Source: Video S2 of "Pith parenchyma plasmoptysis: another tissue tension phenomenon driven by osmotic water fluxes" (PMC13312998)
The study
The author isolates pith parenchyma, the central tissue of the stem, from the growing part of dark-grown Castor bean (Ricinus communis) seedling hypocotyls, and measures how the length of the isolated tissue changes under different conditions of water supply.

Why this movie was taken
It is a "pith in a bubble" experiment. A column of pith parenchyma, cut about 6 mm long and freed from the surrounding tissues, is kept under paraffin oil, which denies it outside water and prevents evaporation. A droplet of water (the matching figure says standard potassium phosphate buffer) is then placed on it. The movie is a greyscale time-lapse from a macroscope with no stain or fluorescent marker; the pith segment is the pale elongated piece on a dark background. It is a single view and opens with a title card. Frame interval, total duration and scale in this file are not stated, and many frames are repeats.

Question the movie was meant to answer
Do the size and shape of the isolated pith segment change under oil and after the droplet is added, and if so how?

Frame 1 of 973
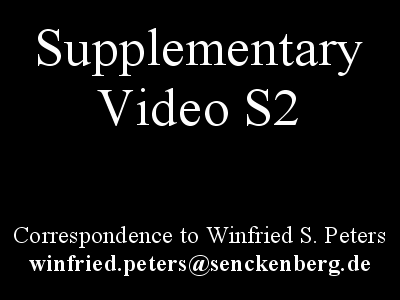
The system is pith parenchyma from the growing zone of a dark-grown castor bean hypocotyl: large, thin-walled, vacuolated living cells that form the core of the stem. Each cell holds solutes that draw water in across its membranes, and the wall resists, so turgor pressure builds. In intact growing stems, the pith is generally held in compression by the stiffer, stretched epidermis and outer tissues. Classical work showed that pith freed from this restraint lengthens, especially when given water. Two responses may be mixed in that lengthening: an immediate elastic release of stored compression, which needs no added water, and a slower swelling as cells take up water, stretching their walls elastically or yielding irreversibly as in growth.

The oil separates these possibilities. Under paraffin oil the segment can neither drink nor dry, so its total water should stay nearly constant, although water can still move between cells, walls and intercellular spaces. The droplet then restores supply, and any change in length, girth or curvature would report where and how fast the cells absorb it.

This frame is only the title card, with no tissue in view, so the segment's starting size, shape and water status cannot yet be judged.

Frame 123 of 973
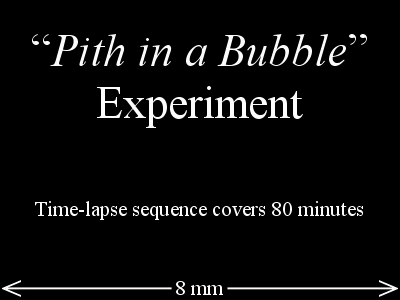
The pith itself is still out of view, so nothing can yet be said about its response; this second card instead gives the scales on which its water relations should be read. The sequence covers 80 minutes and the field is about 8 mm wide, so a segment cut at roughly 6 mm would fill about three quarters of it, and a length change of a few percent should be visible.

Those 80 minutes matter biologically. Elastic recoil of released tissue is generally over within seconds to minutes, and so may be finished before filming starts. Water entering a millimetre-thick tissue, cell by cell and along the walls, typically takes minutes to hours. Slow lengthening that begins only after the droplet arrives would therefore point to water uptake, whereas lengthening under oil alone would favour delayed relaxation or internal redistribution of water. Duration alone would not separate reversible swelling from irreversible wall yielding.

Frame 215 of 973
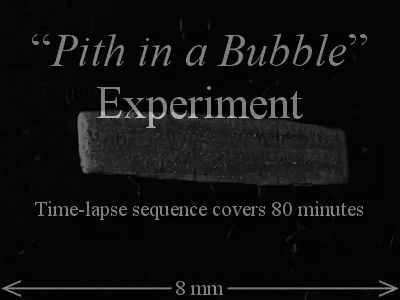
The pith now appears as a freed column of living parenchyma, holding its own shape without the epidermis and outer tissues that would normally compress it. It is nearly straight, with square-cut ends and no obvious splaying or curling, which suggests that its cells carry no strong side-to-side imbalance in turgor or wall stress. Its unstained surface scatters light in a fine grain, partly aligned along the axis, probably from lengthwise cell files, cut walls and some air-filled spaces.

By the 8 mm scale the segment is roughly 5.4 mm long and 1.1 to 1.3 mm wide, so it fills about two thirds of the field rather than the three quarters I predicted. That could reflect an approximate cut or shortening before filming; one view cannot tell. No water droplet is evident, so this is the reference state, presumably under oil. The picture is fading in through the title, so its dimness says nothing about the tissue.

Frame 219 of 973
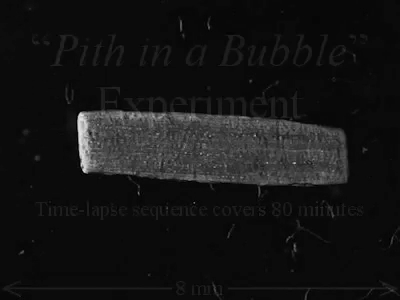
The pith has not measurably changed: both cut ends and both flanks keep their positions, so the column is still about 5.4 mm long, with no new bending or swelling. Its apparent brightening is the title fading out, not a change in the cells' water content or air spaces. Probably little experimental time passes during this fade, so the stillness does not yet show that pith denied water stays at constant length.

The clearer view does strengthen the reading of the tissue as a coherent block. Fine lengthwise lines fit files of parenchyma cells running along the stem axis, and the scattered bright points may be gas-filled intercellular spaces or cut walls, though single cells are not resolved. The flanks look intact, without obvious collapse, but turgor cannot be judged from outline alone. No droplet is visible on the tissue, so this remains the baseline for its later length and girth.

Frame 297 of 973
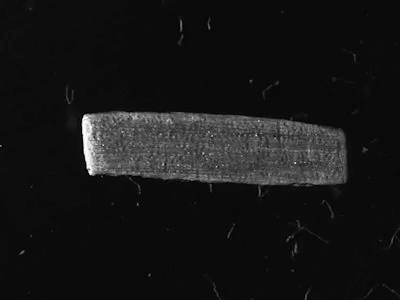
The pith has shortened slightly at a stage when no water droplet is visible on it, the opposite of the lengthening expected if freed cells were still recoiling from compression. One cut end moves inward by about 0.1 mm while the other barely moves, taking the column from roughly 5.4 to 5.3 mm, about 2%. The surface texture closes up along the length of the column, not just at that end. Nearly all of this comes early, within about the first 8 minutes if the 80 minutes are spread evenly over the sequence; the tissue then holds steady for about 20 more.

Girth is unchanged within what can be measured. A 2% shortening at constant volume would need only about 1% widening, so a simple change of shape cannot be excluded. Alternatively, cells probably lost a little turgor as water moved into walls, injured cut cells or intercellular spaces, or was lost before the oil sealed the tissue. A slight tilt could also mimic shortening. The smooth flanks argue against collapse. This shorter, steady state is the better baseline for the droplet.

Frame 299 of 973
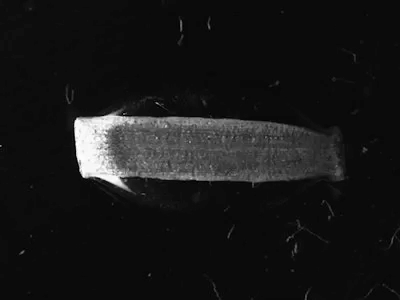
The pith has just regained a water supply: a droplet now wraps most of the column beneath the oil, its faint outline bulging beyond both flanks and tapering toward the two cut ends. Water wets the hydrophilic cut walls and displaces oil there, so parenchyma cells along much of the surface, and perhaps the walls and intercellular spaces behind them, can now draw on it.

The column already measures about 5.4 mm, some 2 to 3% longer than before, mostly because one cut end has moved outward. Turgid cells near the surface could start absorbing at once, but deep swelling this quickly would be surprising. Handling, slight rotation, or capillary pull at the droplet edge could also contribute, so growth is not yet shown.

The narrower-looking middle and the pinched neck near the opposite end probably reflect bending of light by water in oil, as does the intense brightness at the displaced end. Length measured from this new state onward will be the better test of uptake.

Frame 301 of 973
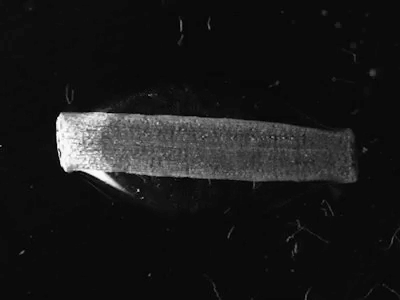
The pith is now lengthening strongly with water available, and the extension is directed along the stem axis. Both cut ends move outward, by roughly 0.35 and 0.25 mm, taking the column from about 5.4 to 5.9 mm, some 10% longer, while its girth narrows by only 2 or 3%. Drift or tilt could not do this. The replay shows that these are neighbouring time-lapse images, so the jump probably took little more than half a minute. That is fast for a tissue over a millimetre thick, and suggests that water reaches many cells quickly, perhaps through cut walls and intercellular spaces.

The cells are probably drawing water from the droplet osmotically, raising turgor and stretching their walls. If the unseen depth narrows as the girth does, the tissue gained about 5% in volume, so part of the extension is a change of shape; the droplet bends light, so that figure is rough. Extension without widening fits walls reinforced crosswise, as cellulose often is in elongating stem cells, though no fibrils are visible here.

This makes uptake a likelier cause of the first 2 to 3% gain than I suggested. Elastic swelling and irreversible yielding remain unseparated. The pinched neck has largely smoothed out, supporting an optical or capillary origin.

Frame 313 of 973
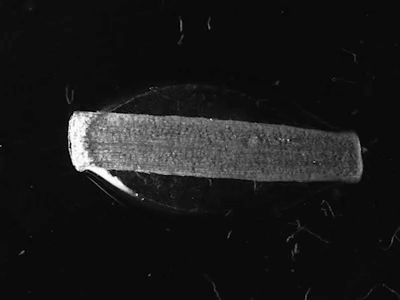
The pith first finishes lengthening, then begins to shorten while the droplet still surrounds it. The column reaches about 6.1 mm, roughly 15% above its length under oil alone, holds there for a minute or two, then shortens progressively to about 5.9 mm, all within roughly 4 minutes. The cut end outside the droplet retreats most, by about 0.25 mm, and the opposite end only slightly.

That uneven retreat is misleading. Speckles on the surface draw together by about 4% at both ends and in the middle alike, so the whole column contracts while also sliding a little toward its opposite end. Bowing out of the viewing plane would foreshorten the ends and spare the middle, so it is not the main cause.

Cells shortening beside a plentiful supply have probably lost turgor by losing solutes: overfilled cells may be bursting or leaking into the droplet, so that their stretched walls recoil. The water beside the flanks has also grown faintly speckled, as it would if particles were leaving the tissue. In a companion recording from the same study, a pith segment in fluid without oil also lengthens by about 15%, then shortens, while starch grains stream from its surface. Bursting itself is not resolved here.

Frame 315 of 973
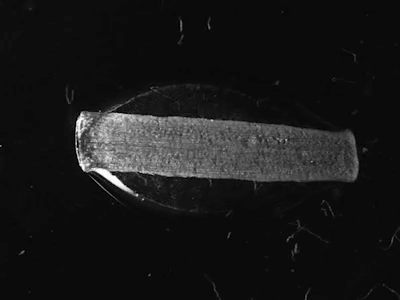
The pith keeps contracting, now visibly at both cut ends. The retreat is about 0.15 mm at the formerly exposed end and 0.1 mm at the other, taking the column from roughly 5.9 to 5.7 mm in about a minute, while girth holds steady and the droplet remains large. Surface speckles close up by about 4% along the column, somewhat more toward the formerly exposed end, and they do so in the middle as well, where a bow would show little foreshortening.

The cells therefore seem to be losing length although water is plentiful, so lack of supply cannot be the reason. Loss of solutes through burst or leaking cells, which lets stretched walls recoil, remains the likeliest explanation; the droplet's surface tension may assist at the protruding end.

The glare at the retreating end has gone and a dark margin now lies close to the cut, so water has probably nearly wetted this end. That alone does not show that cells there have swollen.

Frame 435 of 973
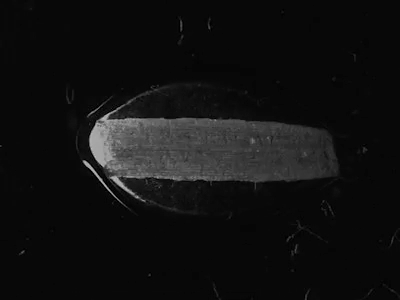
The pith goes on contracting, then settles, and its formerly exposed end now lies inside the droplet margin. Length drops early from about 5.7 to 5.0 mm, mostly within the first 10 minutes or so, and then changes very little for roughly half an hour. Girth stays near 1.2 mm, a few percent more than at the peak, far too little to balance the lost length. If the unseen depth changed in the same way, the tissue has lost more than a tenth of its peak volume.

The surface texture closes up along the whole column, including the middle, to about four fifths of its peak spacing, so this is real shortening, not a bow hidden from view. The column is now shorter than it was under oil, which means that its cells have lost more than the water they gained. With a large droplet still around them, they have probably lost solutes and turgor, through bursting or leaking. The water beside the flanks now carries many fine particles, consistent with cell contents released into it, possibly starch grains. The rounded and oblique outlines of the ends may reflect uneven contraction or bending of light at the droplet surface.

The final dimming affects the whole field and is a fade, not a change in the cells.

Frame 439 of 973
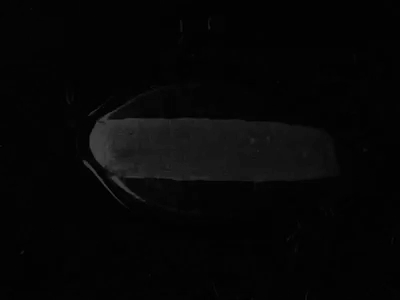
The pith has not measurably changed: both cut ends, both flanks and the droplet margin hold their places while the whole field fades toward black. Length stays near 5.0 mm and girth near 1.2 mm. The loss of fine grain along the cell files comes from the fade, so it does not show water filling the intercellular spaces. So little time passes here that this stillness adds nothing to the long, nearly steady state already seen.

The shape that is held is still informative: the column rests below its 5.3 mm under oil, with water all around it. Intact, turgid cells would be expected to stay swollen there, so the final length fits a tissue in which many cells can no longer hold turgor. The pale crescent at the rounded end may be the cut face or bending of light at the droplet surface, and it cannot be used to measure a tilt.

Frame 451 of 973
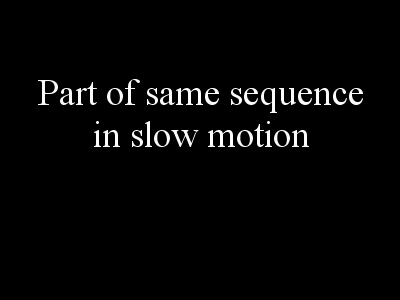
The pith is out of view, so its cells show no new response; the card announces part of the same sequence in slow motion. What follows is therefore the same segment seen again, not a second sample, and any lengthening in it will not be independent confirmation. The first showing left the column near 5.0 mm, below its 5.3 mm under oil, after a peak near 6.1 mm.

The slower replay can test what fast playback hid. Osmotic uptake by many cells should move both cut ends apart and then slow, whereas handling would more likely slide or turn the whole segment. For the later shortening, three causes predict different patterns. Surface tension should act mainly while the droplet margin grips a cut end, bowing should foreshorten the ends and spare the middle, and loss of turgor through the tissue should draw surface marks together along the whole column.

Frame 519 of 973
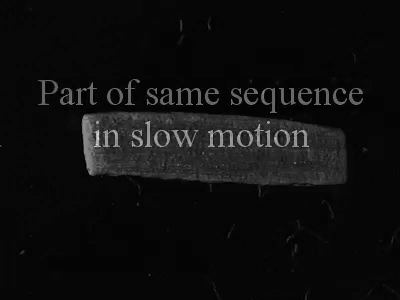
The pith is back in its water-denied state, before any droplet reached it: the column measures about 5.3 mm long and 1.1 to 1.3 mm wide, and no water margin surrounds it. That matches the slightly shortened length it held under oil, so the replay begins from the baseline already described, not from the final droplet state near 5.0 mm. The segment's return to this length is an edit, not recovery by its cells, and its dimness is again the fade.

One end already shows a narrow pale strip along its cut, about a sixth of the girth wide, probably an obliquely cut or slightly tilted face. A pale cut face can therefore be visible before any water-driven change, so it is not by itself evidence that the column bends.

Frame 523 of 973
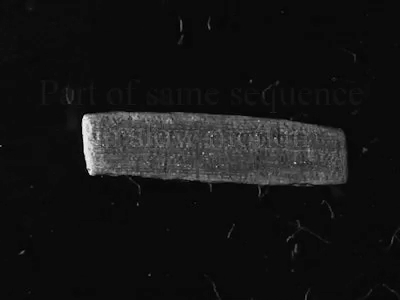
The pith has not measurably changed: the column stays about 5.3 mm long and 1.1 to 1.3 mm wide, with both cut ends and both flanks in place and still no water around it. Only the fade makes the tissue look brighter, so its cells have not shown any gain or loss of water. The interval is too short to test how stable the cells are without a supply.

The clearer view does sharpen the dry reference state. The pale strip along one cut end keeps its width, roughly 0.2 mm, so it belongs to the tissue before wetting, probably as an obliquely seen cut face. Fine lengthwise lines and scattered bright points persist between the ends, consistent with cell files, cut walls and gas-filled spaces. If water later enters those spaces, the bright points should dim locally, whereas swelling cells should push the ends apart; the two need not coincide.

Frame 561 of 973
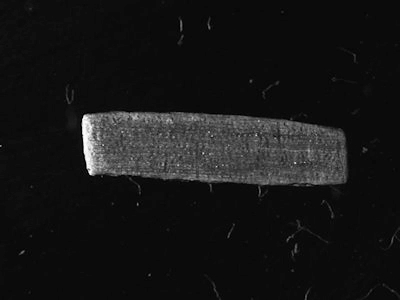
The pith holds its length and shape while it is denied water: the column stays at about 5.3 mm, both cut ends and flanks keep their places, and no droplet margin has appeared. Individual bright points among the lengthwise cell files also keep their positions and spacing, so no part of the tissue is visibly stretching while another shrinks. That makes hidden internal compensation unlikely along the surface in view, although deeper cells could still exchange water unseen.

This is what a tissue with nearly constant total water should do once any elastic recoil is over, and it gives no sign of continuing relaxation. The replay holds each picture for about a dozen frames, so this interval covers only about 2 minutes. The first showing, however, already showed this length holding for roughly 20 minutes, so the stillness is meaningful. The persistent bright points suggest the presumed gas-filled spaces have not yet been flooded.

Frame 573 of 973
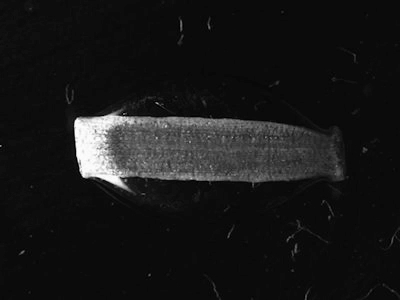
The pith regains its water supply in this replay of the wetting already described: a droplet now wraps its middle, with both cut ends still protruding into oil. Cells along the wetted flanks can start drawing in water, but little extension is visible yet. The column goes from about 5.3 to 5.4 mm, roughly 2%. One end moves outward by about 0.15 mm, while the other shifts slightly inward and the whole segment turns a little. Part of what I read at first wetting as an outward push by one end is therefore sliding and rotation when the droplet was placed, so uptake is less secure as the cause of this first gain.

The immersed middle looks about 6% narrower, while the exposed ends keep their girth. That pattern fits water in oil acting as a weak diverging lens, rather than cells shrinking. The intense glare spreads past the flank, so it comes from the droplet's surface. Bright points persist in the wetted region, giving no sign of general flooding of the presumed gas spaces.

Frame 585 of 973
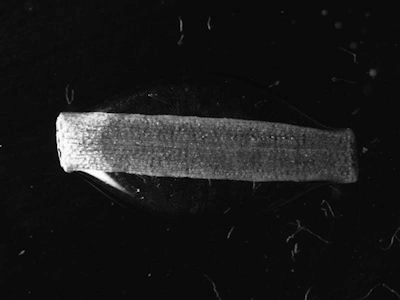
The pith now lengthens along the stem axis while water is available: the column grows from about 5.4 to 5.9 mm, roughly 10%, as its cut ends move outward by about 0.35 and 0.25 mm. This replays the extension already described, so it is not independent confirmation. It does separate that extension from the earlier sliding, because now both ends move apart and the accompanying turn of a degree or two is far too small to explain the gain. Only one new picture appears in this interval, so the whole jump fits into little more than half a minute.

Capillarity is a weak explanation, since a droplet's surface tension should mostly draw protruding ends inward, whereas one end pushes farther out of the water margin. Osmotic uptake by the parenchyma cells therefore becomes the likeliest driver. The column narrows by 2 or 3% as it lengthens, so some of the extension is a change of shape, probably because the walls yield more lengthwise than crosswise. In Arabidopsis hypocotyls, crosswise microtubules, which guide cellulose, are reported in inner cortical cells [PMC6143341]; this pith was not examined that way. Bright points persist among the cell files, so extension does not require general flooding of the presumed gas spaces. The droplet beside the flanks has begun to look faintly speckled, perhaps from particles washed or released from the tissue.

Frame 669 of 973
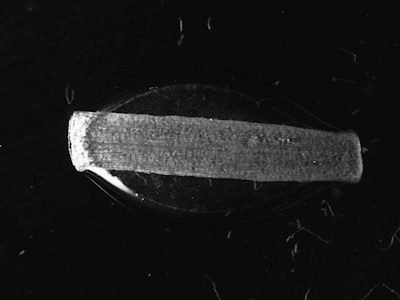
The pith completes its extension, reaching about 6.1 mm early on and holding there for a minute or two, then shortens slowly at first and faster late, to about 5.9 mm. Nearly all the retreat is at the end still protruding into oil while the opposite end hardly moves, yet the surface speckles draw together by the same 4% near each end and in the middle. The whole column is therefore contracting and also sliding slightly, so a general loss of turgor fits, and bowing, which would spare the middle, does not.

Water spreads along the cut walls toward the protruding end, then its margin stops while the end keeps retreating, so the contraction starts before that cut face is engulfed and simple engulfment cannot be its cause. Meanwhile the droplet beside the flanks grows steadily brighter and more finely speckled, while the oil outside does not. Fine particles are probably leaving the tissue.

The simplest account is that cells take up water until many burst or leak, releasing their contents and the turgor that held their walls stretched. A companion recording from the same study shows starch grains leaving similar pith in fluid as it lengthens and then shortens; the particles here are not identified.

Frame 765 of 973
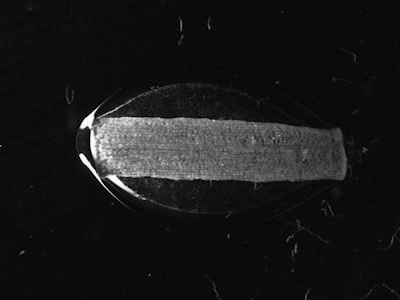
The pith contracts strongly, now at both cut ends: length falls from about 5.9 to 5.1 mm in roughly 5 minutes, with the ends retreating roughly 0.4 and 0.3 mm. Girth rises only slightly, to about 1.24 mm. Surface speckles close up by 14 or 15% near each end and in the middle alike, matching the fall in total length. This is a true shortening spread through the tissue; a bowed column would keep its middle at full length.

The formerly exposed end first retreats while still touching oil, then water spreads over its cut face within a minute or two. Contraction continues more slowly inside the droplet, and a gap opens between this cut end and the water margin. Capillary pull by that margin can therefore help only up to engulfment, and an internal cause is needed afterward.

That cause is probably loss of solutes and turgor from many cells, which lets their stretched walls recoil even though water is at hand. The droplet continues to brighten with fine particles beside the flanks, consistent with material leaving the cells, though no single cell is seen to burst. Bright points are still plentiful on the tissue, so their earlier fading was probably shifting reflections and not flooding of gas spaces.

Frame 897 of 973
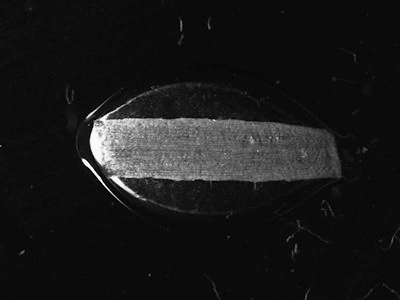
The pith is now finishing its contraction inside the droplet: length falls only from about 5.1 to 5.0 mm, slowing throughout, and girth stays near 1.2 mm. The remaining shortening is still spread along the tissue, about 2% toward the engulfed end, 4% in the middle and 6% toward the opposite end, where the cut outline becomes more oblique.

The engulfed end keeps its outer limit while its pale crescent widens from roughly 0.1 to 0.3 mm, mostly early, then holds. This could be the cut face turning toward us or a change in glare through the curved water surface. A slight local tilt is possible, but it cannot explain the lost length, which is not concentrated there.

The fine speckling of the droplet also levels off and keeps its pattern, as if released particles have settled and few more are arriving. Contraction and release slowing together fit cells that have largely lost what they could lose, with their walls near their unstretched length. Neither exhaustion of water nor continued uptake would be expected to leave the column below its length under oil.

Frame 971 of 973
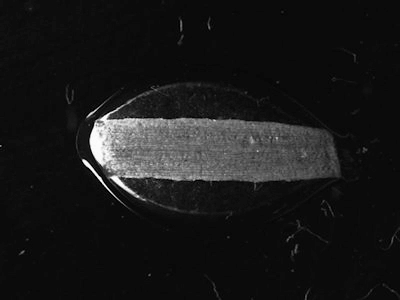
The pith has come close to rest inside the droplet: length stays near 5.0 mm and girth near 1.2 mm, and surface speckles change spacing by less than 1%. The end opposite the engulfed one retreats by at most about 0.02 mm, barely measurable, and the crescent at the engulfed end no longer widens. A still-ample water margin makes exhaustion of the supply an unlikely reason for stopping. Cells newly filled to water balance should leave the column long, but it rests below its dry length, so more probably many cells have lost turgor and their walls have finished recoiling. The speckled droplet keeps its pattern, with no sign of further release.

Taken together, the segment held its length under oil in the replay, extended about 15% along the axis within minutes of wetting while narrowing slightly, then contracted by about a fifth from that peak along its whole length. Osmotic uptake best explains the extension, and bursting or leaking of overfilled cells probably explains the contraction. The movie shows the shortening and the clouding of the droplet, not the rupture of cells. Because much of the extension was lost so soon, most of it was probably elastic swelling rather than lasting growth, although some irreversible wall yielding cannot be excluded.

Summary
Pith parenchyma cells hold osmotically active solutes, so available water tends to enter them, raising turgor and stretching their walls. Oil removes that supply. A card gives the sequence 80 minutes; no clock is shown, so times here are estimates. Under oil the column shortened slightly in the first showing, from about 5.4 to 5.3 mm (frames 219–297), held that length for roughly 20 minutes, and held it again in the slower replay (519–561). A droplet then wrapped its middle (299, replayed at 573), with length near 5.4 mm, partly through sliding and rotation. The column lengthened to 5.9 mm by the next time-lapse picture (301, 585) and peaked near 6.1 mm a minute or two later (between 301 and 313, and between 585 and 669), narrowing by a few percent. Osmotic uptake is the likeliest driver. Length then fell to 5.9 mm (669), 5.1 mm (765) and 5.0 mm (897–971), although water was plentiful. Surface marks drew together near both ends and in the middle alike, so this was true contraction. The droplet filled with fine particles over the same period. Bursting or leaking of overfilled cells, with loss of turgor, probably caused the contraction.

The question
Yes, size and shape change, and the change is transient. Without added water the segment does not lengthen: it shortens by about 2% (219–297) and is then steady (241–297, 523–561). Soon after the droplet arrives it extends about 15% along its axis without widening (573, 585 and the peak before 669). It then contracts by about a fifth from that peak, to below its starting length (669, 765, 897), and comes to rest (971). So the extension needs water from outside, but the cells cannot sustain it. One end becomes rounded and the other oblique; bowing out of the viewing plane cannot explain the shortening, because the middle shortens as much as the ends. It is one segment shown twice. Companion recordings from the same study help: a segment in fluid without oil lengthens and shortens by similar amounts while releasing starch grains, whereas pith still attached to a whole hypocotyl segment keeps extending during a 420-minute sequence. What the movie does not show is cells bursting, or how much of the extension was irreversible.

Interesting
1. The tissue contracted while surrounded by water (669–897), beginning before one cut end was engulfed, and ended below its length under oil. I am confident the shortening is real and fairly confident that turgor was lost. That cells burst is an inference. A dye that enters only broken cells, or a droplet with enough osmoticum to limit swelling, would test it: the second should reduce or prevent the contraction.

2. The water beside the tissue grew brighter and more finely speckled from first wetting until about frame 801, while the oil outside did not change. The particles are probably starch grains or other cell contents, by analogy with the companion recording, but some may be debris from cut cells. Iodine staining of the droplet and close-up imaging of the flanks would show what they are and when they leave.

3. The tissue lengthened about 15% in a few minutes while narrowing a few percent (573 to the peak), so its volume probably grew much less than its length. Crosswise-reinforced walls could direct swelling lengthwise. I am fairly confident of the anisotropy, but the droplet bends light and the cause is a guess. Imaging from the side and mapping cellulose orientation would test it.

